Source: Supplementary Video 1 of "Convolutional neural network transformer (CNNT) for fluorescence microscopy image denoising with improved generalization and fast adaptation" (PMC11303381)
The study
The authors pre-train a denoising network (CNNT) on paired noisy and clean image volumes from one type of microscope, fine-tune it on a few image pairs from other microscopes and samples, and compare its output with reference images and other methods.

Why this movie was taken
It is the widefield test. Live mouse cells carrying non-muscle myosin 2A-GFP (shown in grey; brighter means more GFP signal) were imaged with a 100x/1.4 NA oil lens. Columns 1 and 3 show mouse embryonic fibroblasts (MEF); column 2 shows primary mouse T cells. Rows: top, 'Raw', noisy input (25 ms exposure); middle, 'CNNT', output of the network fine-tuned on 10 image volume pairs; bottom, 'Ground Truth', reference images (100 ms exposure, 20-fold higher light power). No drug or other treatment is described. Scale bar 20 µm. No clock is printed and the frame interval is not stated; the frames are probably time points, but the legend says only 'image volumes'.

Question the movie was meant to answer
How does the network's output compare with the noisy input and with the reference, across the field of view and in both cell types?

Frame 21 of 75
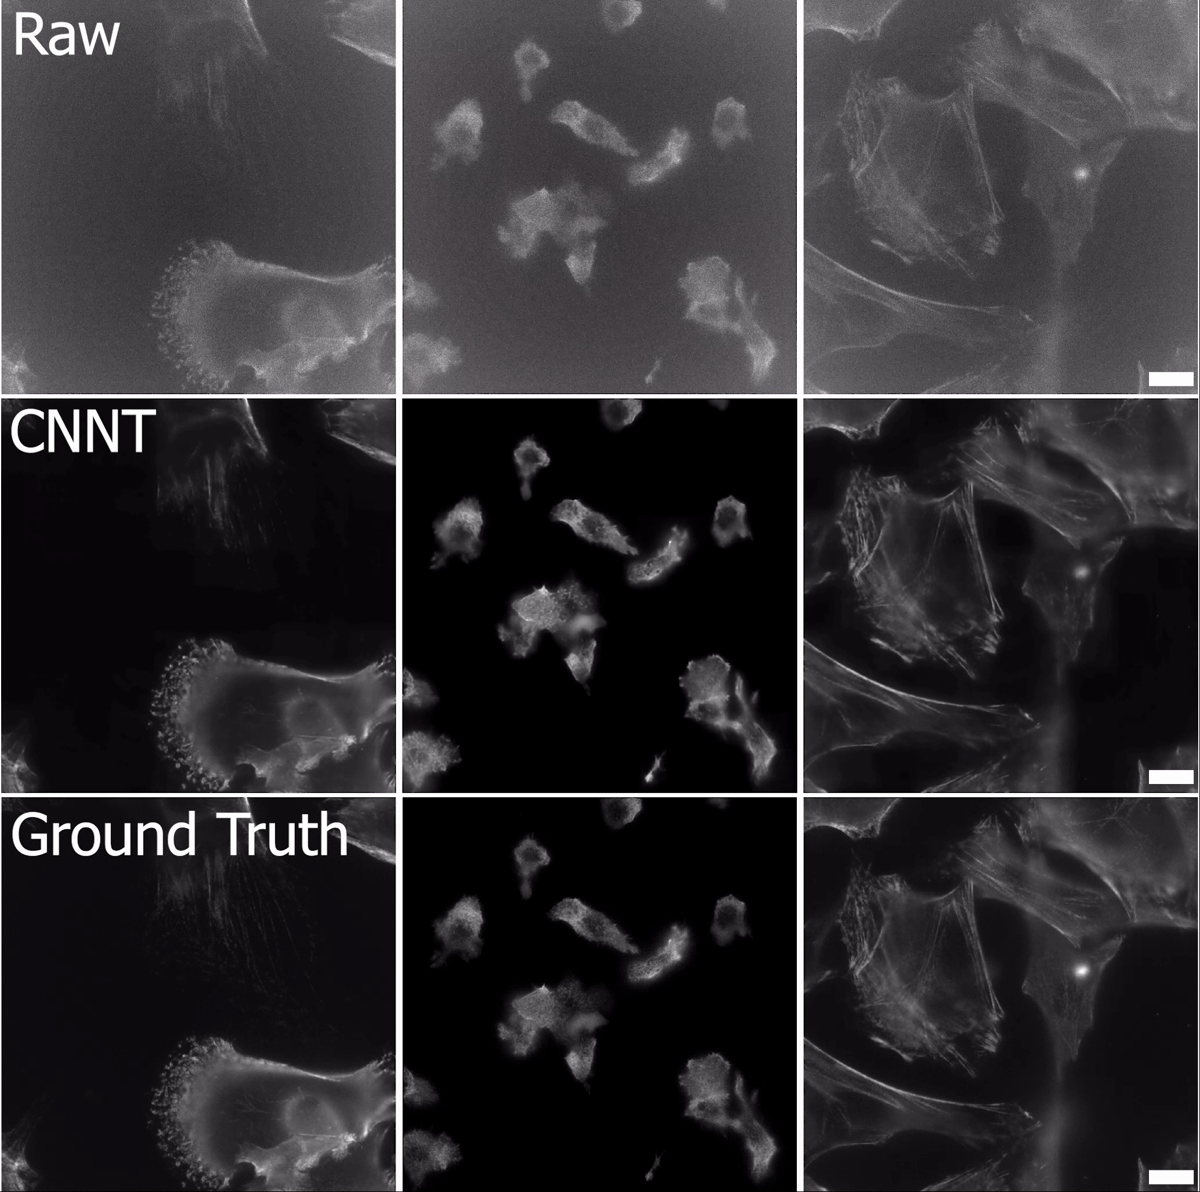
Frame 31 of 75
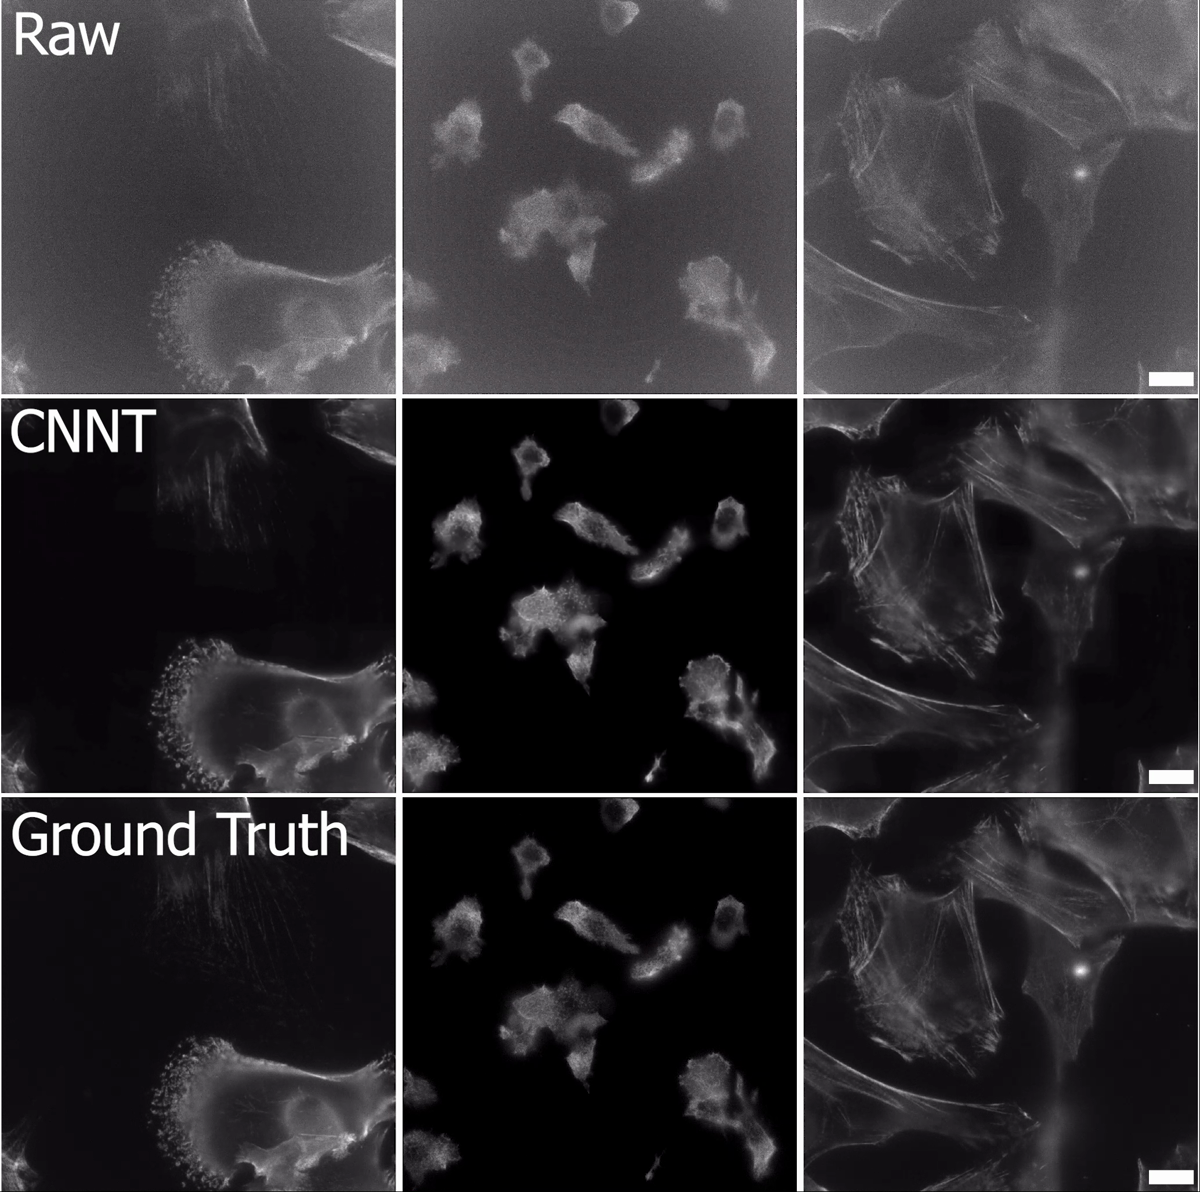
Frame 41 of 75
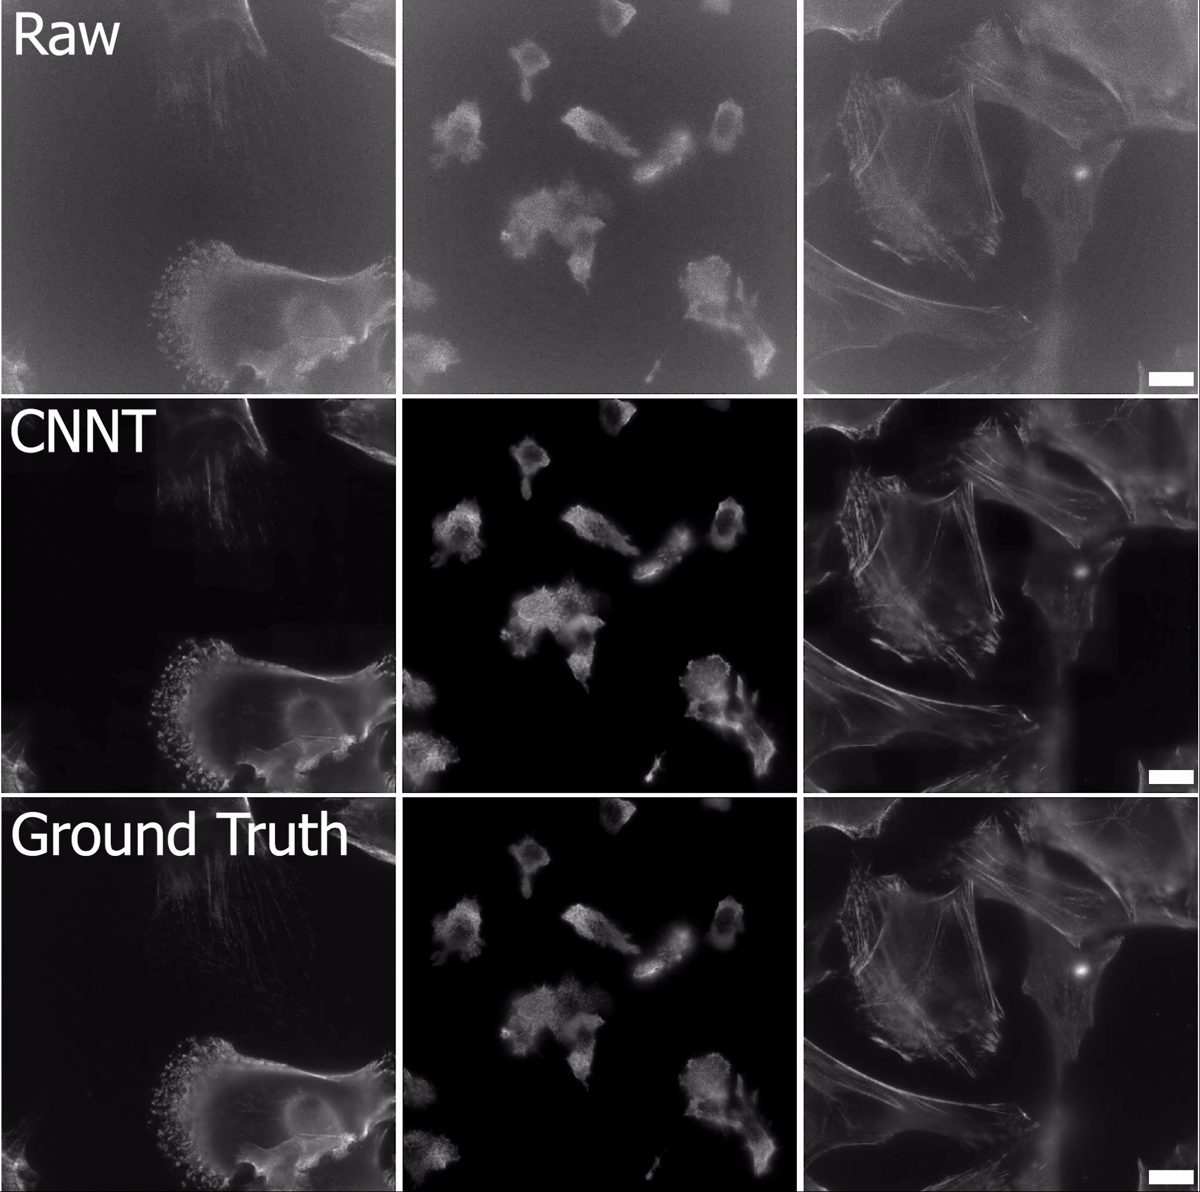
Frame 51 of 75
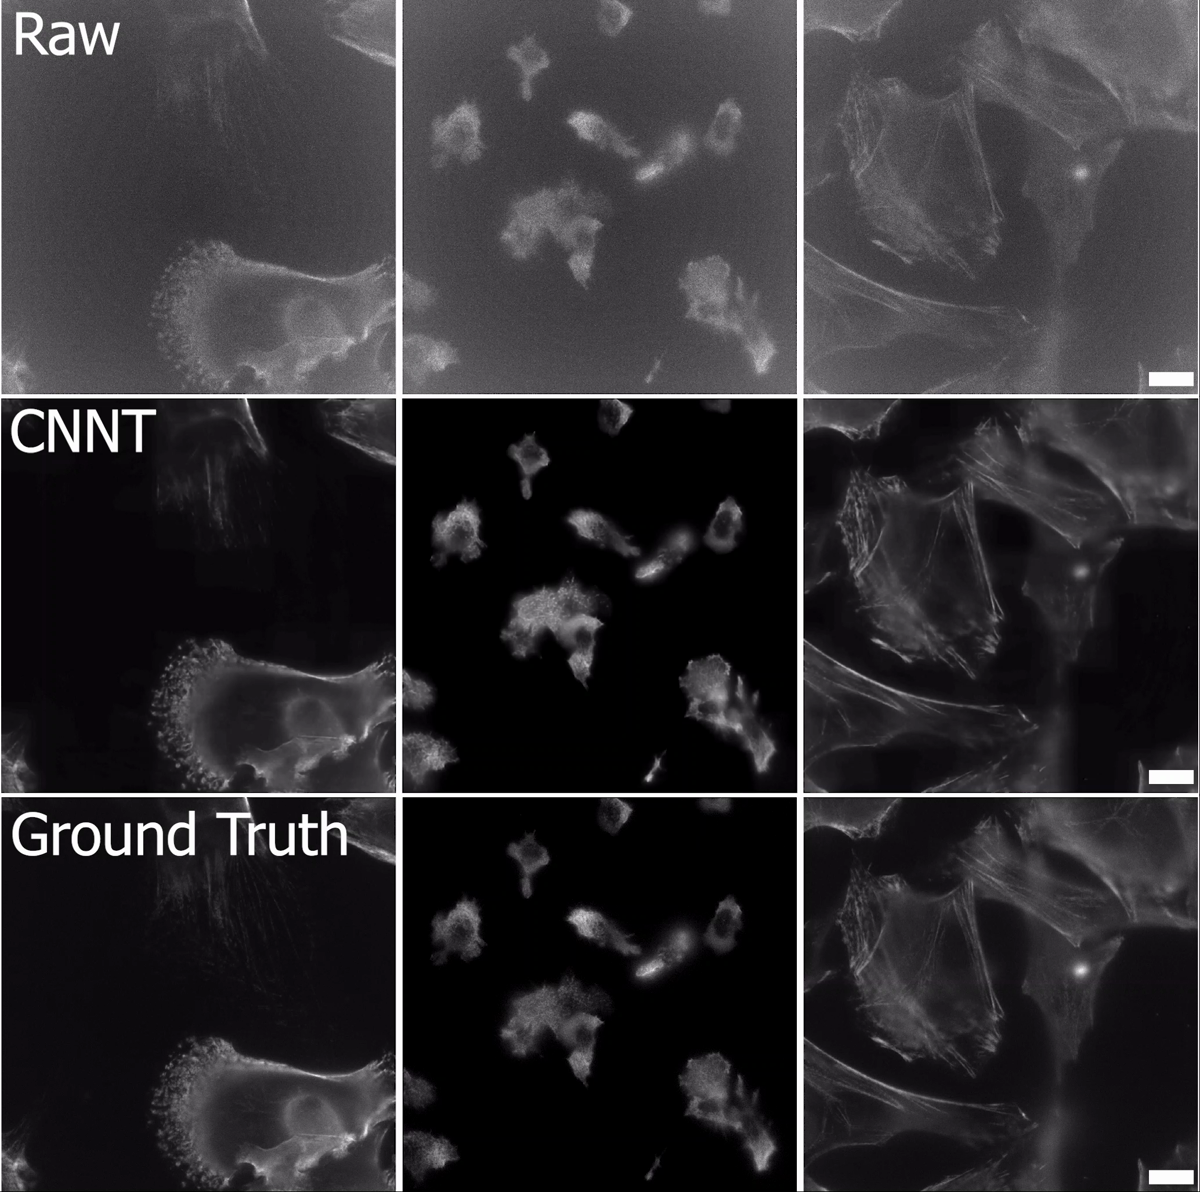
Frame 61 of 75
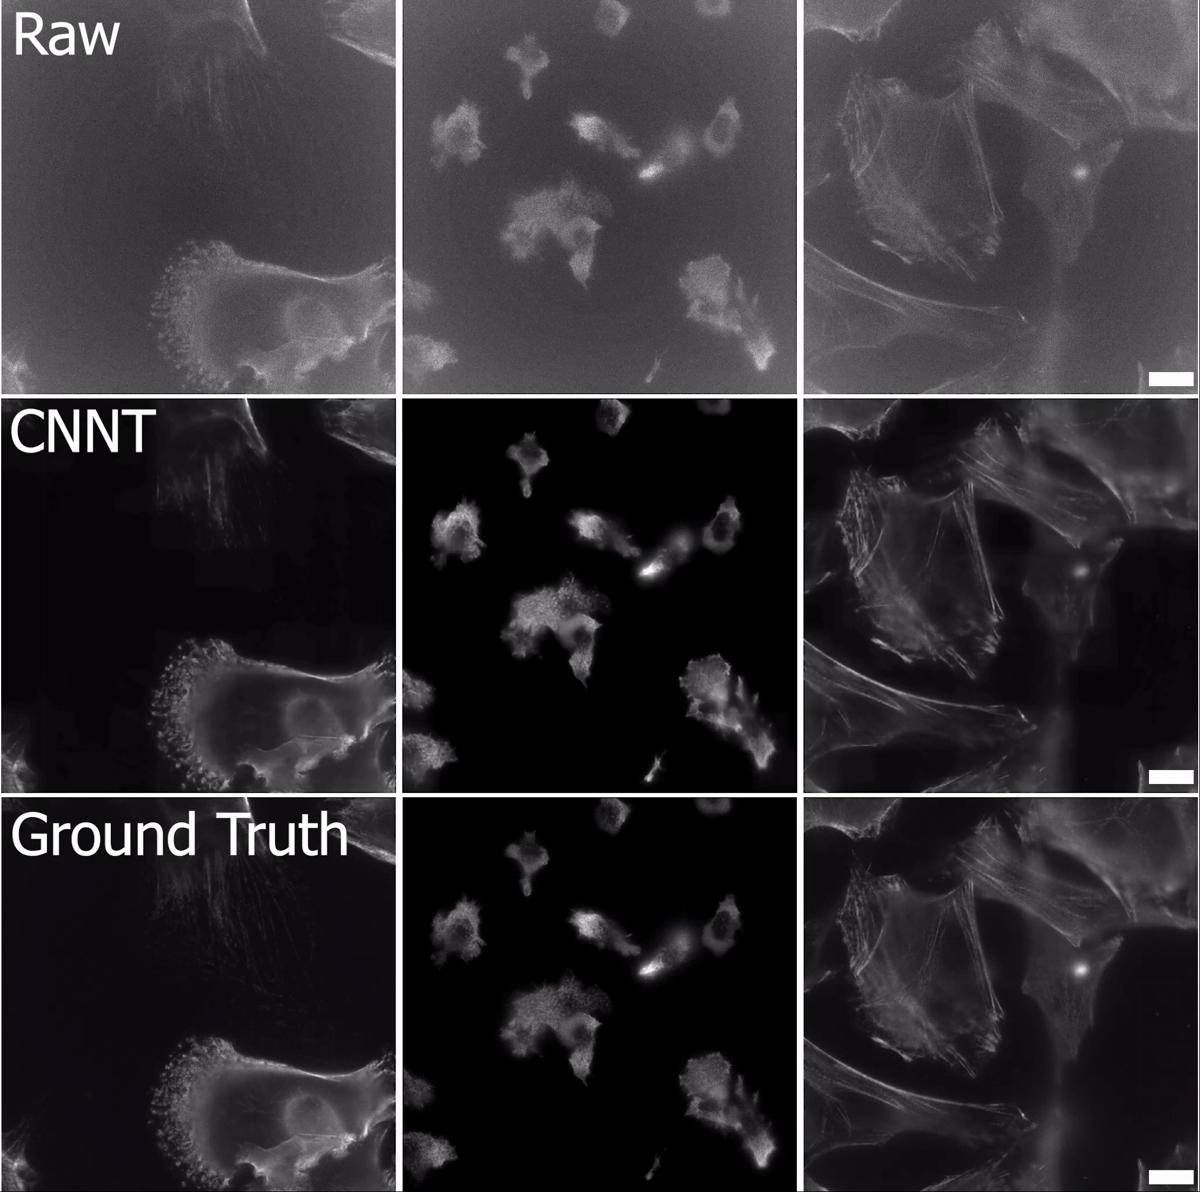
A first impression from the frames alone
The curved T cell reverses its myosin 2A polarity, then condenses it into a cap at a retreating end, with no front advancing. Seen: myosin starts brightest at the far end, breaks into scattered spots around frames 21-31, reappears at the opposite end, and condenses into the brightest T-cell structure in the field by frames 60-75 as that end withdraws. The far half dims and blurs into a ring around a dark centre. Raw, network output and reference agree. Known: migrating T cells enrich myosin 2A at the rear. Inference: one rear breaks down and another forms through a scattered intermediate, followed by contraction that draws in more filaments. The usual partner of a rear, an advancing front, is missing, so rear formation and protrusion may be uncoupled here. Thickening or lifting of the cell could add to the cap signal in widefield.

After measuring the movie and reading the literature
Bright myosin cap marks retraction, not proven reversal
In one T cell the brightest patch of a motor protein switches ends, but this looks mainly like one end shrinking into a dense cap while the other, still holding most of its signal, goes out of focus.

No z-stack, volume marker, actin label or clock exists here, so the mechanism cannot be settled. All claims about the end switch concern one T cell.

What is seen: in raw, network and reference rows, the brightest myosin 2A signal moves from the north-east (far) end to the south-west end between frames 21 and 41, and a saturating cap forms by frames 60-75. The south-west tip retreats about 6.7 um and the cell shortens from about 33 to 26 um.

What is not supported is a reversal of polarity. Widefield light from a lifted object is spread out rather than lost, so integrated signal is the better measure. The north-east third keeps its reference signal (77.4k to 78.5k) while its peak and texture about halve and its halo grows from 21% to 53%. Blurring that end artificially keeps its integral and removes texture; dimming it does the opposite. Neighbours stay sharp, so this is not stage drift. Against this, simple blur does not reproduce the full halo or dimming, the north-east half loses 7-17% in the reference (not in raw under moving splits), and one lower threshold gives a 6-12% loss for the third by frame 61. Some real redistribution is therefore possible. The largest loss is from the middle of the cell. A lifted uropod is inference, in line with PMC4136924.

The cap is at least largely compaction: its third loses 40% of its area and doubles in density. Its integrated signal gains 11-27% in the reference and 4-44% in raw, depending on background, so recruitment remains open. Of four other T cells that shrank by more than 10%, three gained peak brightness and one lost it; the left cell also dimmed along its lost edge. Retraction with brightening is common in this field but not a rule.

The 'scattered intermediate' is not supported: the reference is granular from frame 1, with flat texture through frames 21-31; the network row looks spottier. 'No front advancing' cannot be judged, because the end that could advance is defocused and no front marker exists. Light-induced contraction is a live but untested trigger.

The source paper uses these cells only to test denoising. Myosin-rich rears in T cells (PMC4136924) and myosin relocalisation in reversing neutrophils (PMC8595366) are published. What remains is one ambiguous cell: a correct visual impression, an unsupported mechanism, low novelty.

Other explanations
1. Real reversal, myosin leaving the old rear for a new one (about 15%). For: peak switches; SW third gains; NE half loses up to 17% in GT. Against: NE third holds its signal; the largest loss is from the middle third; NE follows the blur pattern. 
2. Local recruitment into the cap on top of compaction (about 45%, compatible with the leading account). For: +27% in-mask, raw up to +44%, fast brightening after frame 55. Against: the raw gain is +4% with another background, and thickening or better focus would look the same.
3. Light-induced contraction as trigger (about 25%). For: if the stated settings applied here, each reference frame has nominally 80x the light dose of a raw frame (20x power, 4x exposure); T-cell field area falls 5.5%; 4 of 7 other measured T cells shrink by more than 10%. Against: the left cell grows 1965->2278 px and the top-right cell gains almost as much area as it loses; no low-light control.
4. Whole-field focus drift (about 3%): neighbours stay sharp. 
5. Network or display artefact (about 2% for the cap): raw and GT agree.
6. Bleaching (about 2%): field signal falls 8% and cannot brighten a cap.

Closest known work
Nearest: PMC4136924 (passages read). Live TIRF and 3D confocal images of myosin IIa-GFP in mouse CD4 T cells; myosin is enriched at the trailing edge and in an upward-pointing uropod, and contraction serves rear detachment. Same: protein, cell type, myosin at retracting and lifted ends. Differs: ICAM-1 and chemokine, no end switch described in the passages read. 
PMC8595366 (passages and myosin section read): optogenetic reversal of HL60 neutrophils with tagged myosin light chain, 5 reversers of 147; myosin relocalisation lags Cdc42. Same: myosin tracked at both ends. Differs: cell type, stimulus, channels, true reversal.
PMC8718804 (passages read): blue light changes PC3 motility with intensity; bears on rival 3 only.
PMC10557721 (passages read): septins and T-cell contractility; no match found.
PMC2808253 (search opening only): Rho/ROCK and microtubules in T-cell polarity.
Left as new: only one cell in which a second myosin-dense end appears while the first seems to persist out of focus; unproven.

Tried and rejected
My first count, '2 of 2 other retracting cells brighten', was selective; the wider count is 3 of 4. Fixed-axis halves: the SW half loses signal because the cell slides out of it, so cell-relative thirds were added. Thresholds 25 and 60 fail at some frames (mask fragments or axis flips). Left-cell thirds discarded because the axis flipped. Sharpness shows no breakup at frames 21-31 in GT. Eight literature searches found no T-cell report of exactly this event.

